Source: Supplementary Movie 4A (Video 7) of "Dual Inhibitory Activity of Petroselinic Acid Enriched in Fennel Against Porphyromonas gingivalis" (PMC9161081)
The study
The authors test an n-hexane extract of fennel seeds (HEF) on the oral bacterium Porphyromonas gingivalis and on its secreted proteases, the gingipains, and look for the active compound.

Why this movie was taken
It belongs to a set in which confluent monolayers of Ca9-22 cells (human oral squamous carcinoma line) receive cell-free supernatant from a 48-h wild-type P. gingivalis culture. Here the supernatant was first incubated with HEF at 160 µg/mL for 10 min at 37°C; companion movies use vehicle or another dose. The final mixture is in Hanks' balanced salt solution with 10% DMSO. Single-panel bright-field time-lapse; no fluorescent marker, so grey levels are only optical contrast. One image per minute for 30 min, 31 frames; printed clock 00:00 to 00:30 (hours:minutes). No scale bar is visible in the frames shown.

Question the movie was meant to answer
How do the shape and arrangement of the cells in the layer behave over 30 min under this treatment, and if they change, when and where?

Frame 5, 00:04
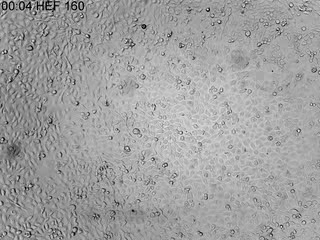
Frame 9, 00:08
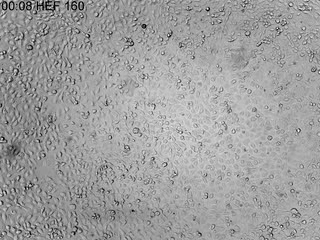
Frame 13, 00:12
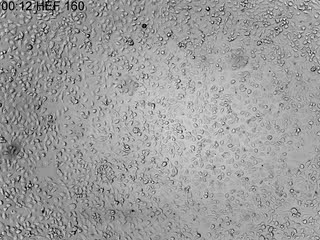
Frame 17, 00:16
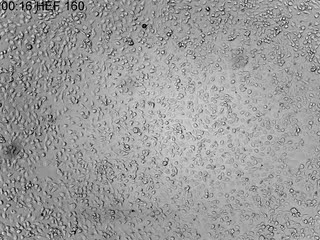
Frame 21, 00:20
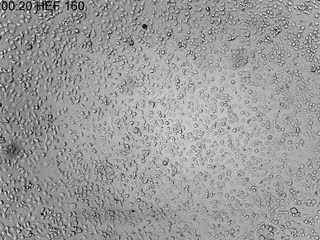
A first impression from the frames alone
Cells lose their shared borders and become compact but stay anchored, stopping short of detachment and clumping. Seen: the tiled sheet becomes mostly separate compact bodies, yet recognisable cells and clusters keep their places and neighbours to 00:30, with no broad bare area and no peeling. Per the notes, vehicle layers go on to clump and bare the dish. Inference: partly inhibited supernatant may separate two steps that normally run together, loss of cell-cell contact and loss of dish adhesion. Possible causes are junction proteins being more protease-sensitive, one gingipain (Rgp or Kgp) being blocked more than the other, or retraction fibres holding the cells. Another reading is that the compact bodies are only thickened cell centres, with a thin spread margin still attached that bright-field cannot show. It could also be a slow version of the vehicle course cut off at 30 min.

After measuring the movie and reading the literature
Treated cells round up but stay put
When fennel extract partly blocks the bacterial proteases, mouth-lining cells slowly become compact, separate-looking bodies but keep their places for 30 minutes, which mostly looks like the early stage of the untreated course in slow motion; one companion movie hints, without proof, that rounding and letting go can be separated.

First, what is missing: no movie runs beyond 30 minutes, and I found no inhibitor-only well and no attachment, junction or viability assay. Cause and mechanism are therefore untested.

The layer in the HEF 160 movie does what the first reader described. The bright mesh of cell borders gives way, between about 5 and 20 minutes, to mostly separate compact bodies; this part rests on sight, because my border filter failed. The bodies stay where they are. From minute 12 to minute 30, 75% of image blocks are found again within 1.5 pixels, against 1-2% in two of two vehicle movies. Gaps stay at 3% of the area, whereas vehicle layers open to 28-31%. The motion test detected an imposed 2-pixel diagonal shift in all 216 blocks, and drift was at most 1.3 pixels. This end state appears in two of four inhibitor movies opened. HEF 640 stays in place but is less separated, and PA 2000 is too hazy to score.

The interpretation is weaker. The reader supposed that contact loss and loss of dish adhesion normally run together. In vehicle B they do not: compact, separate cells sit in place at 4-6 minutes and only then gather into clumps. The paper itself writes of rounding and 'subsequent' detachment. Plotting gap area against image contrast, a rounding proxy, puts HEF 160 at 30 minutes on vehicle B at 4 minutes, and its contrast was still creeping up. The simplest account is a slower version of the ordinary course, cut off at 30 minutes, with gingipains partly inhibited. Against it, the curve decelerates, and the contrast match holds for only one of two vehicle movies.

One of four inhibitor movies, petroselinic acid at 500 micrograms per millilitre, fits delay poorly. Its contrast follows vehicle B almost minute by minute, yet gaps reach only 4% against 28%, and cells keep their places. That hints at separable steps, but it is one well, contrast depends on focus, its gaps did creep up, and a direct fatty-acid effect on the cells is not excluded.

The source paper shows the dose series in Figure 3D and intermediate rounded cells in Figure 4F but does not name, time or measure a rounded-yet-anchored state in what I read. The nearest known work is rounding before detachment in HeLa cells, separable by contractility inhibitors (PMC10165398); gingipain rounding and detachment depend on dose and enzyme (PMC7198712). What is left as new is the timing and positional measurement. I rate it a new case of a known kind.

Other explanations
1. True uncoupling (rounding proceeds, dish release blocked), ~20% for HEF160. For: 1 of 4 inhibitor movies (PA500) reaches vehicle-B contrast with no release for about 20 min. Against: n = 1 well; contrast depends on focus; matches 1 of 2 vehicle movies; PA500 gaps did creep from 0.016 to 0.042; HEF160 never reaches the contrast at which vehicle B clumps. 
2. Direct lipid or fatty-acid effect on host cells (dead or non-contractile cells stuck in place), ~10%. For: no extract-only movie or viability test found, serum-free medium with 10% DMSO. Against: higher doses give flatter layers in Figs 3D and 4F. 
3. Compact bodies are thickened centres with thin margins still attached: untestable at 320x240 bright-field, compatible with 1 or with delay. 
4. One gingipain blocked more than the other: not testable; residual activities are similar within error at 64 ug/mL, and 160 was not assayed in Fig 3A,B. 
5. Focus, drift or codec artefact, <5% for the positional result.

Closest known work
Nearest opened: PMC10165398 (passages): Accutase on HeLa; partial adhesion loss triggers actomyosin rounding with retraction fibres before detachment; with ROCK inhibition cells stay attached until knocked off. Same: rounding and release are linked but separable. Differs: enzyme, cell type, and its attached cells stay flat. 
PMC7198712 (opened, passages): 4 nM gingipains leave keratinocytes visually normal, 40 nM RgpB or HRgpA round and detach them at 45 min, Kgp needs 100 nM; cells viable. Same: dose-dependent gingipain rounding and detachment. Differs: purified enzymes, no anchored intermediate in what I read. 
PMC9161081 (source, opened): same movies, rounding then detachment, dose-dependent protection. 
PMC7755767 (opened, passages): P. gingivalis detaches Ca9-22, dose-dependent, endpoint only. 
PMC9789138 (opened, passages): live imaging of enzymatic harvest; dilution slows detachment of overconfluent cultures, clumping on release. 
PMC6932823, PMC8861192 (abstracts only): gingipains degrade junctional proteins. 
Left as new: only the timing and positional measurement of the compact-in-place state in 2 of 4 inhibitor movies.

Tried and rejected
Absolute-threshold bare area: insensitive, replaced by a relative threshold that finds the vehicle gaps. Bright-ridge filter: rises with cell halos, rejected. 'Two steps normally run together': contradicted by vehicle B. A single time-rescaling for all inhibited movies: fails for PA500, kept for HEF160. PA2000 position score (0.18): against a general in-place claim if taken at face value, but the movie is hazy and low in contrast, so not scored. Toxicity as main cause: disfavoured by dose direction, not excluded. Retraction fibres: not resolvable. Not done: contrast-independent cell-body segmentation.

